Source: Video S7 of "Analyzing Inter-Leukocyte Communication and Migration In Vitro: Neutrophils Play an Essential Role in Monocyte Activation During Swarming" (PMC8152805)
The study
The authors film human blood leukocytes around clusters of bacterial particles in vitro, and use two-photon imaging of the ear skin of living, anaesthetised mice to examine how different leukocytes behave around a site of inflammation.

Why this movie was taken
It is the neutrophil-depleted condition of the mouse experiment; a separate movie shows mice with neutrophils. DsRed+/- Cx3cr1gfp/gfp Tyrc-2J/c-2J (albino) mice received anti-Gr1 antibody 24 h before a brief pressure trauma to the ear. At least three hours after the trauma, a laser made a small focal injury in the dermis (targeted region about 25-35 µm wide) and imaging began immediately. Green: Cx3cr1-GFP macrophages/monocytes; the injury site in the image centre is also green, from autofluorescence. Red: DsRed in stroma. Single panel; 3D stacks taken every 30 s; the printed clock (h:min:s) runs from 0:00:00 to 1:14:30. No scale bar in the movie.

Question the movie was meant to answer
In skin depleted of neutrophils, how do the GFP-positive cells move over time, and how does their movement relate to the injury site?

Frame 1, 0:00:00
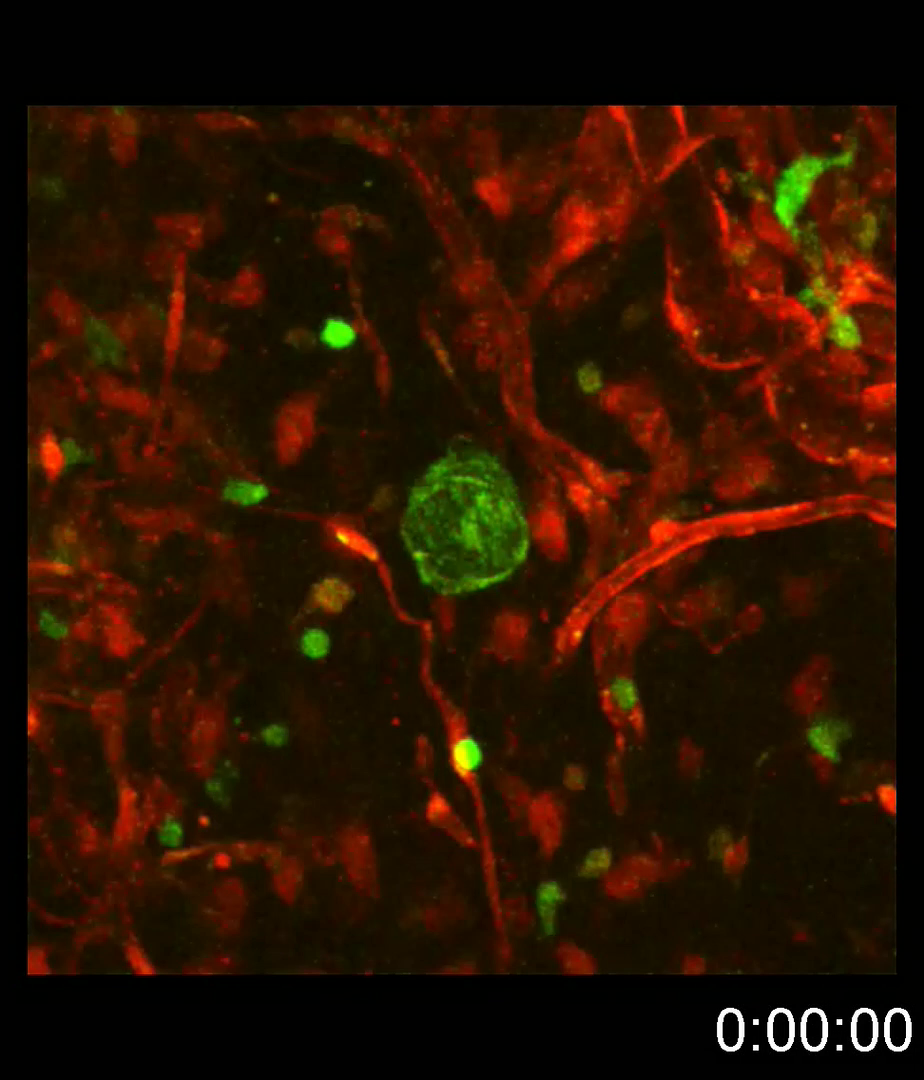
This is living mouse ear dermis just after a laser killed a small patch of tissue, and the GFP-positive monocytes and macrophages have not yet gathered around it. The lesion is the round autofluorescent body, probably heat-altered matrix and dead cells, so its signal does not report leukocytes. DsRed stromal cells and fibres surround it, along with branching tubes whose paired walls suggest vessels.

GFP cells lie scattered through the dermis. Most are compact and rounded, which fits recently recruited monocytes or cells that are not yet polarised; a few are irregular, including an elongated one with a tapering extension in the dense stroma far from the lesion. One bright cell overlaps a thin stromal strand, though a projection cannot prove contact. The earlier pressure trauma probably brought some of these cells out of the blood.

In other work, damaged cells release ATP and other danger signals; neutrophils swarm in and amplify recruitment with LTB4, while resident macrophages extend processes over small lesions. Anti-Gr1 removes the neutrophils, and can also reduce Ly6C-high monocytes. Both Cx3cr1 alleles carry GFP, so these cells also lack working fractalkine receptor. The test is whether they still find the wound, and how they move around it.

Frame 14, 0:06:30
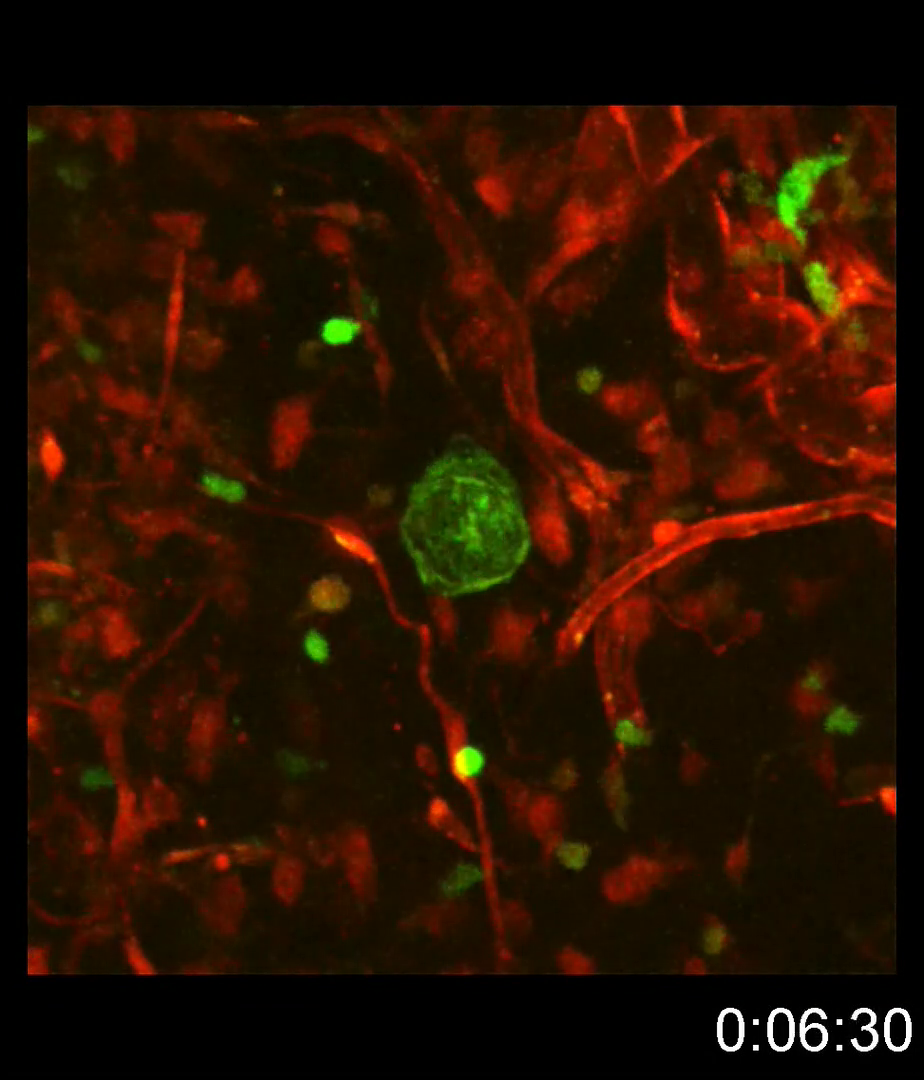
The GFP cells are already motile, but they are not yet converging on the wound. One cell below the lesion changes from elongated to compact to broad as it crosses a stromal strand, covering about three-quarters of the lesion's width, mostly sideways. This fits amoeboid crawling, in which actin-driven protrusion and rear contraction reshape the whole cell. It dims as it goes, probably by changing depth.

Another cell creeps along a probable vessel, away from the lesion. It is far too slow to be carried by blood flow, but the projection cannot show whether it is inside or outside the wall. A cell on the opposite side of the lesion also shifts outward. The bright round cell on the strand hardly moves, and the large cell in dense stroma reshapes its extension while its body stays put.

Such mixed directions suggest local searching, perhaps started by the earlier trauma. Any attractant from the lesion may still be too weak or too recent to orient these cells.

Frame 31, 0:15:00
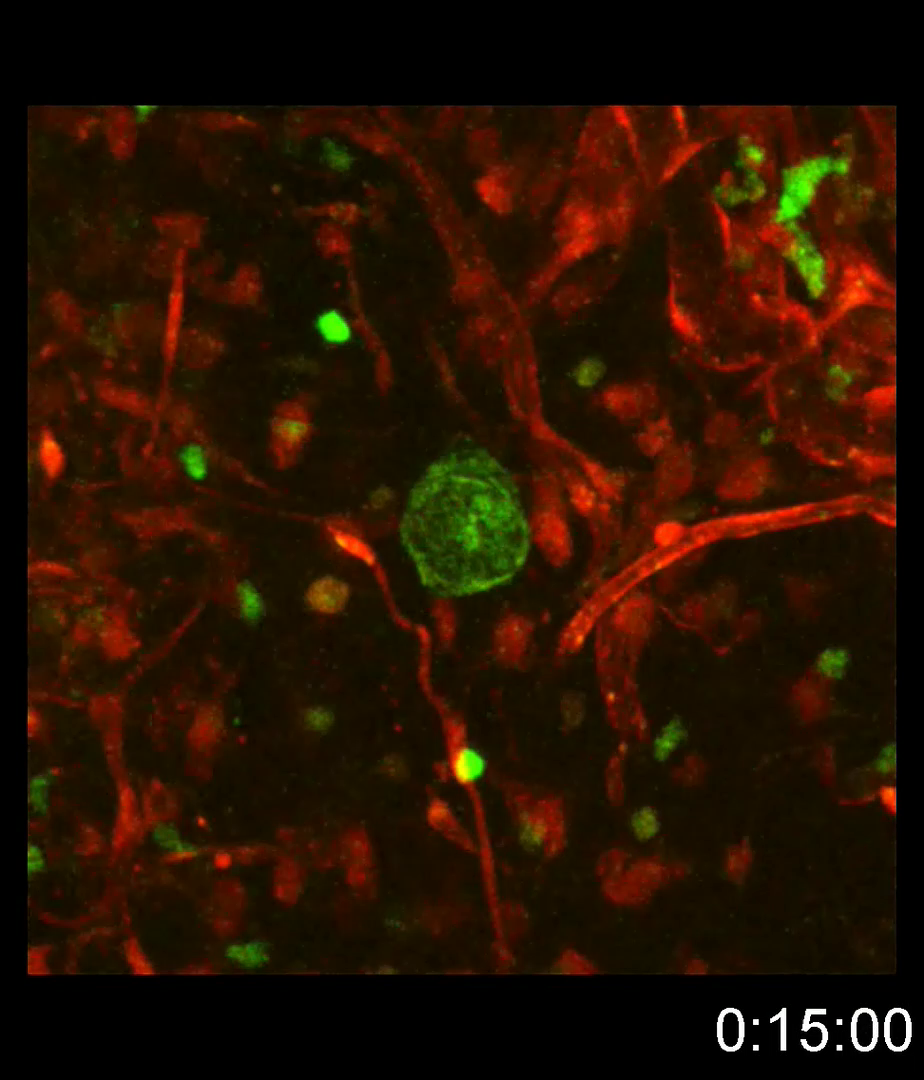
The GFP cells keep crawling, but 15 minutes in they still do not converge; more moving cells end slightly farther from the wound than nearer, and none has settled on its margin. The compact cell beside the lesion runs past a dim stationary neighbour for over half a lesion width, partly around the wound, and ends only about a quarter width farther out. The cell on the probable vessel leaves its end, again heading outward. In contrast, one cell from the deeper field crawls about a lesion width inward, and a dim one meanders slightly closer. If the lesion is at its targeted size, these net speeds are about 2-4 µm/min. However, the GFP cells would then be only about 5-7 µm across, so the lesion is probably larger and the true speeds higher.

Movement also differs between cells. The two brightest round cells barely shift, so they may be firmly attached or not polarised. In the dense stroma, the large cell and its neighbour change shape in place and now appear to touch. Several bright compact bodies appear there at 0:12:30 and are gone within 30 seconds, far too fast for crawling, so they are probably blood-borne cells passing through a vessel.

The runs show that motility is intact; weak or absent guidance, perhaps because neutrophil relay signals are missing, could explain the lack of convergence.

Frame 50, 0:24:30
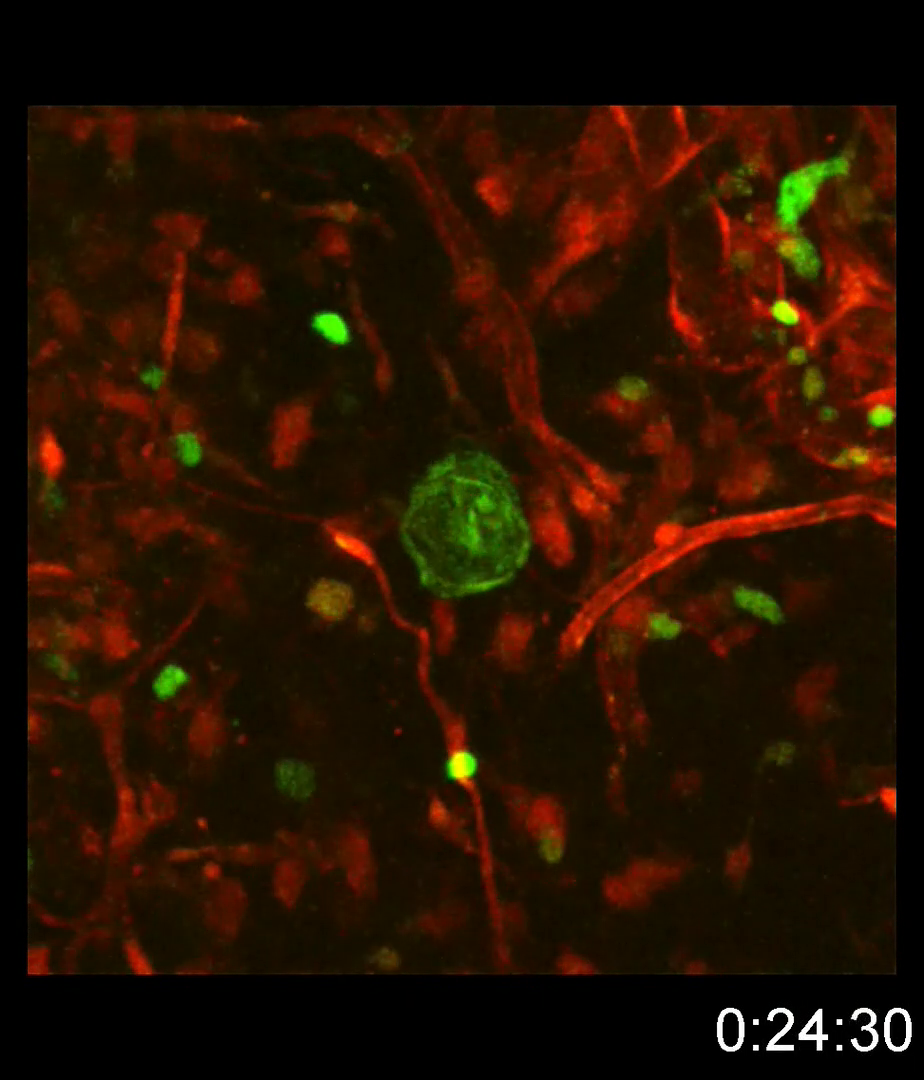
The wound still does not impose a common direction, though movement now differs between its two sides. The cell that passed its dim stationary neighbour continues outward, turning partway and reshaping, for nearly another lesion width. This persistence could be internal polarity or another local cue. A dim cell near it also drifts outward. On the opposite side, one cell crawls up beside the probable vessel, cutting its distance from the lesion centre by about a quarter. A second elongated cell, probably one from farther out, also ends closer, while a third moves away. Vessel- or matrix-guided crawling would explain these approaches as well as weak chemotaxis, and no cell reaches the margin.

In the dense stroma, compact GFP bodies appear in a rough row in the last 30 seconds; a smaller group was visible only at 0:19:00. That is too abrupt for ordinary crawling, so these are probably blood-borne monocytes in a vessel. A neighbouring bright cell, present from about 0:23:30, shifts along more slowly and may be rolling or crawling. The anchored round cells remain in place.

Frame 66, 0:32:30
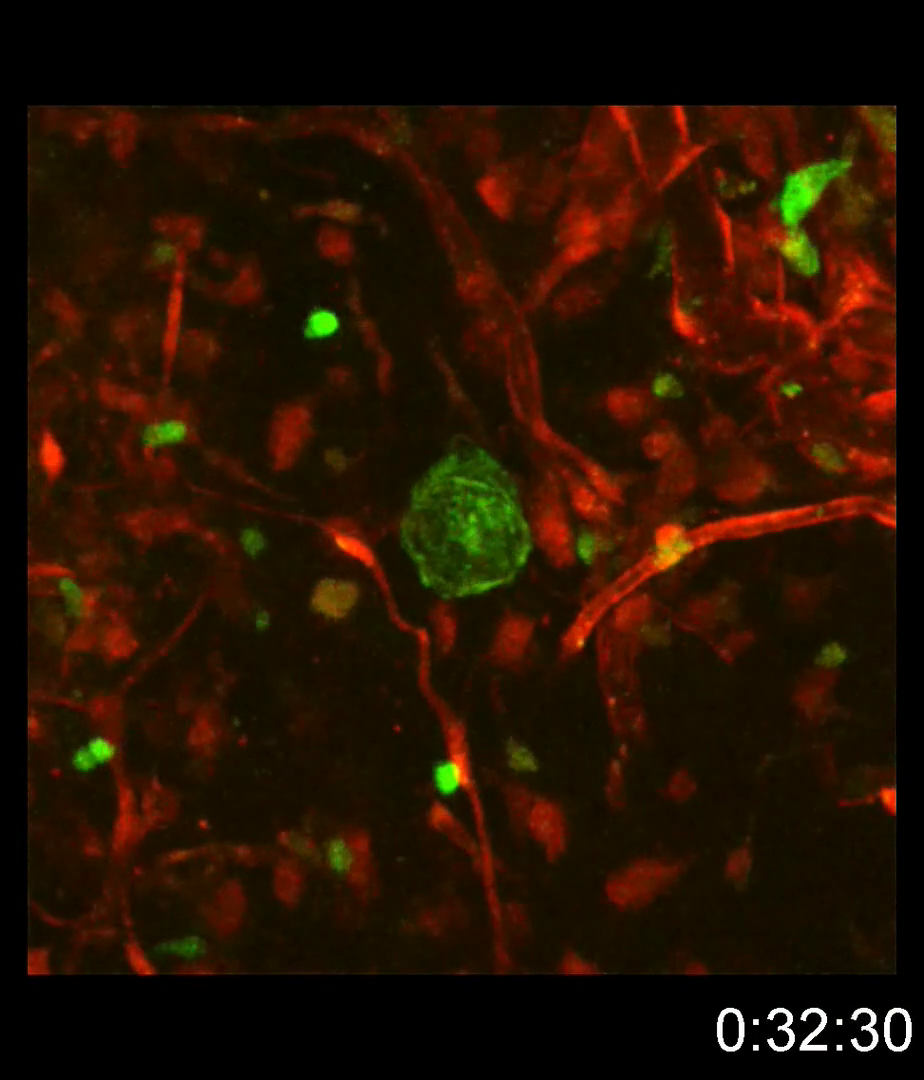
More GFP cells now move toward the wound than away, but the bias is not strong enough to call recruitment. Beside the probable vessel two cells advance one behind the other by about 0.8 lesion widths (roughly 3 µm/min); the leader crosses the vessel's line and stops about 0.4 lesion widths from the margin, while the follower now overlaps the vessel. A dim cell below makes a similar inward run. On the opposite side, the dim body seen earlier resolves into two, probably overlapping cells: one heads closer, the other away. Of the cells that clearly move, about twice as many end nearer as farther, a small-sample difference that chance could produce. Approaches from several sides would fit a weak attractant, but also local guidance by vessel and matrix.

The response is not uniform. The persistent outward runner keeps going and becomes two-lobed at a stromal strand, as if squeezing around it. The anchored cell on the other strand shifts slightly to its side.

The row in dense stroma is gone within 30 seconds. Another appears at 0:30:30, in a curved channel nearby, and again lasts only one stack, supporting blood-borne transit rather than infiltration.

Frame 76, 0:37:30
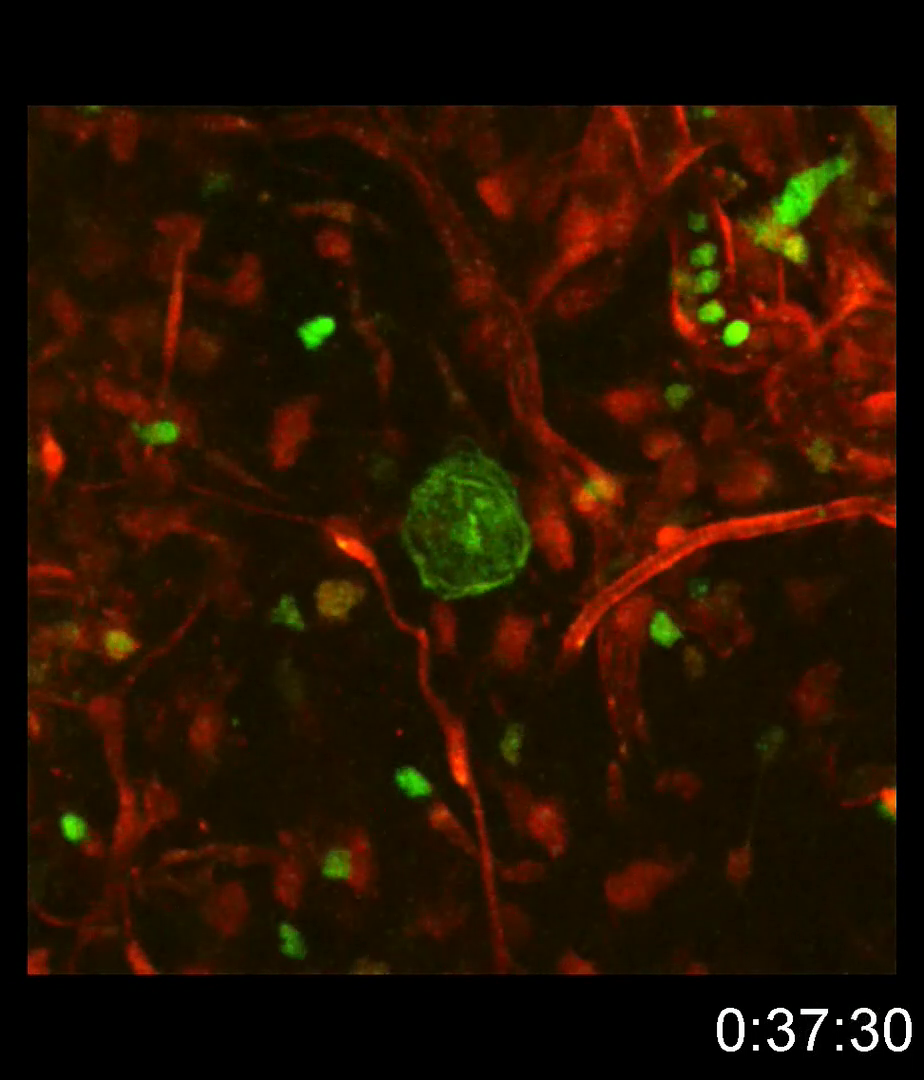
The inward movement does not become a sustained advance, as expected for local searching with little guidance. Of the two cells beside the probable vessel, the leader comes within about a third of a lesion width of the margin near 0:35, then backs off along the stroma to about half a width. Its follower turns back from the vessel and ends slightly farther out. On the opposite side a faint cell does advance, by roughly half a lesion width, to about 0.3 widths from the margin. Two cells farther out crawl partly inward, but the persistent runner pulls its two lobes together and still heads away. The DsRed-positive bodies around them stay in place, so no neutrophil-like population is moving, which fits depletion.

The previously anchored cell leaves its strand after about 0:34, elongating as it crawls sideways. Its rounded state was thus reversible, consistent with loosened adhesion and renewed polarity.

Bright bodies flash through the dense stroma at 0:34:30 and appear farther along the same curved path at 0:35; five more line that path at 0:37:30. This order favours a vessel carrying monocytes, although one moving cell captured repeatedly during a stack could produce a row.

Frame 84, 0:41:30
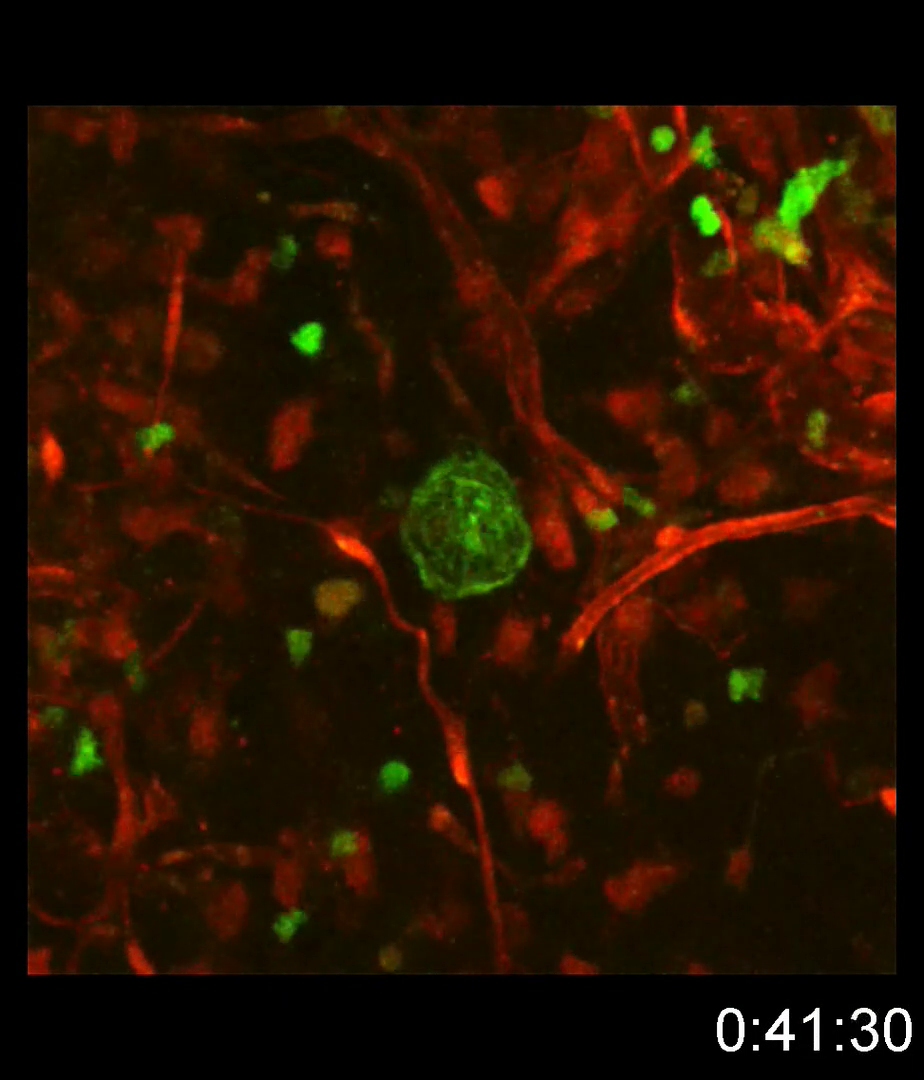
The wound still fails to hold or steadily draw in the GFP cells. The leader near the probable vessel slips around the tip of a stromal strand and ends no closer to the margin. A dimmer cell becomes visible on the wound side of the vessel from about 0:40 and moves up beside it, nearly touching. It may have passed beneath the vessel, and their meeting could reflect a shared path as easily as signalling. On the opposite side, the faint cell that had approached slides along the margin within about a quarter of a lesion width, without spreading on it.

Meanwhile a bright cell beyond the vessel, the follower that turned back, runs outward by about 0.7 lesion widths (roughly 4-6 µm/min). A faint cell farther out crawls a similar distance inward, whereas several others mostly reshape in place. Motility is therefore robust, but its direction remains individual, as expected if guidance is weak or local.

In dense stroma the row is replaced within 30 seconds by small bodies farther along the path, then nothing; bright bodies appear just as abruptly at 0:41:30. This again suits blood-borne transit. A separate cell has been creeping into the same area gradually since about 0:38, as expected for crawling.

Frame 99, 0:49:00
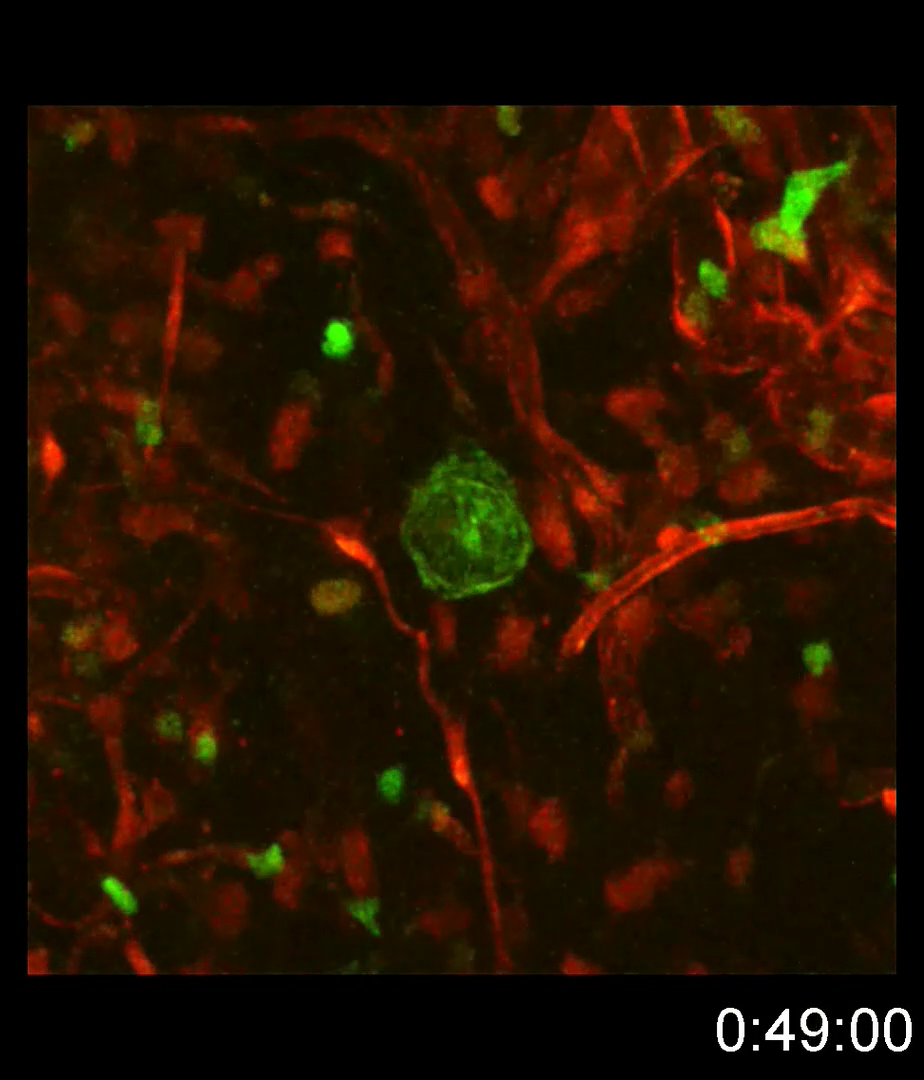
The two GFP cells beside the probable vessel come very near the wound, but it does not hold them. They move together through the stromal strands to about 0.3 lesion widths from the margin by 0:45, then separate. One probably runs back to the vessel, covering nearly a lesion width in four minutes (roughly 6-8 µm/min); the other comes within a quarter of a width before slipping around a strand. Any attraction or adhesion near the margin is therefore weak, or easily overridden by the cell's own polarity and the matrix.

Elsewhere, a cell on the far side of the lesion runs about a lesion width away from it, and two neighbours below crawl past each other in opposite directions, which a strong common gradient would not predict. One cell beyond them runs outward and sideways for over a lesion width and becomes rod-like, while a bright cell above elongates, edges inward and rounds up again.

In dense stroma, a dense file of bright bodies appears at 0:45:30 and is gone 30 seconds later, again suggesting transit. The cell that crept in earlier instead moves gradually along the same curved path, for about 1.2 lesion widths (roughly 4-6 µm/min). In other work, patrolling monocytes crawl along dermal vessels at about 17 µm/min (PMC5742122); this cell could be one moving slowly, or could be outside the wall.

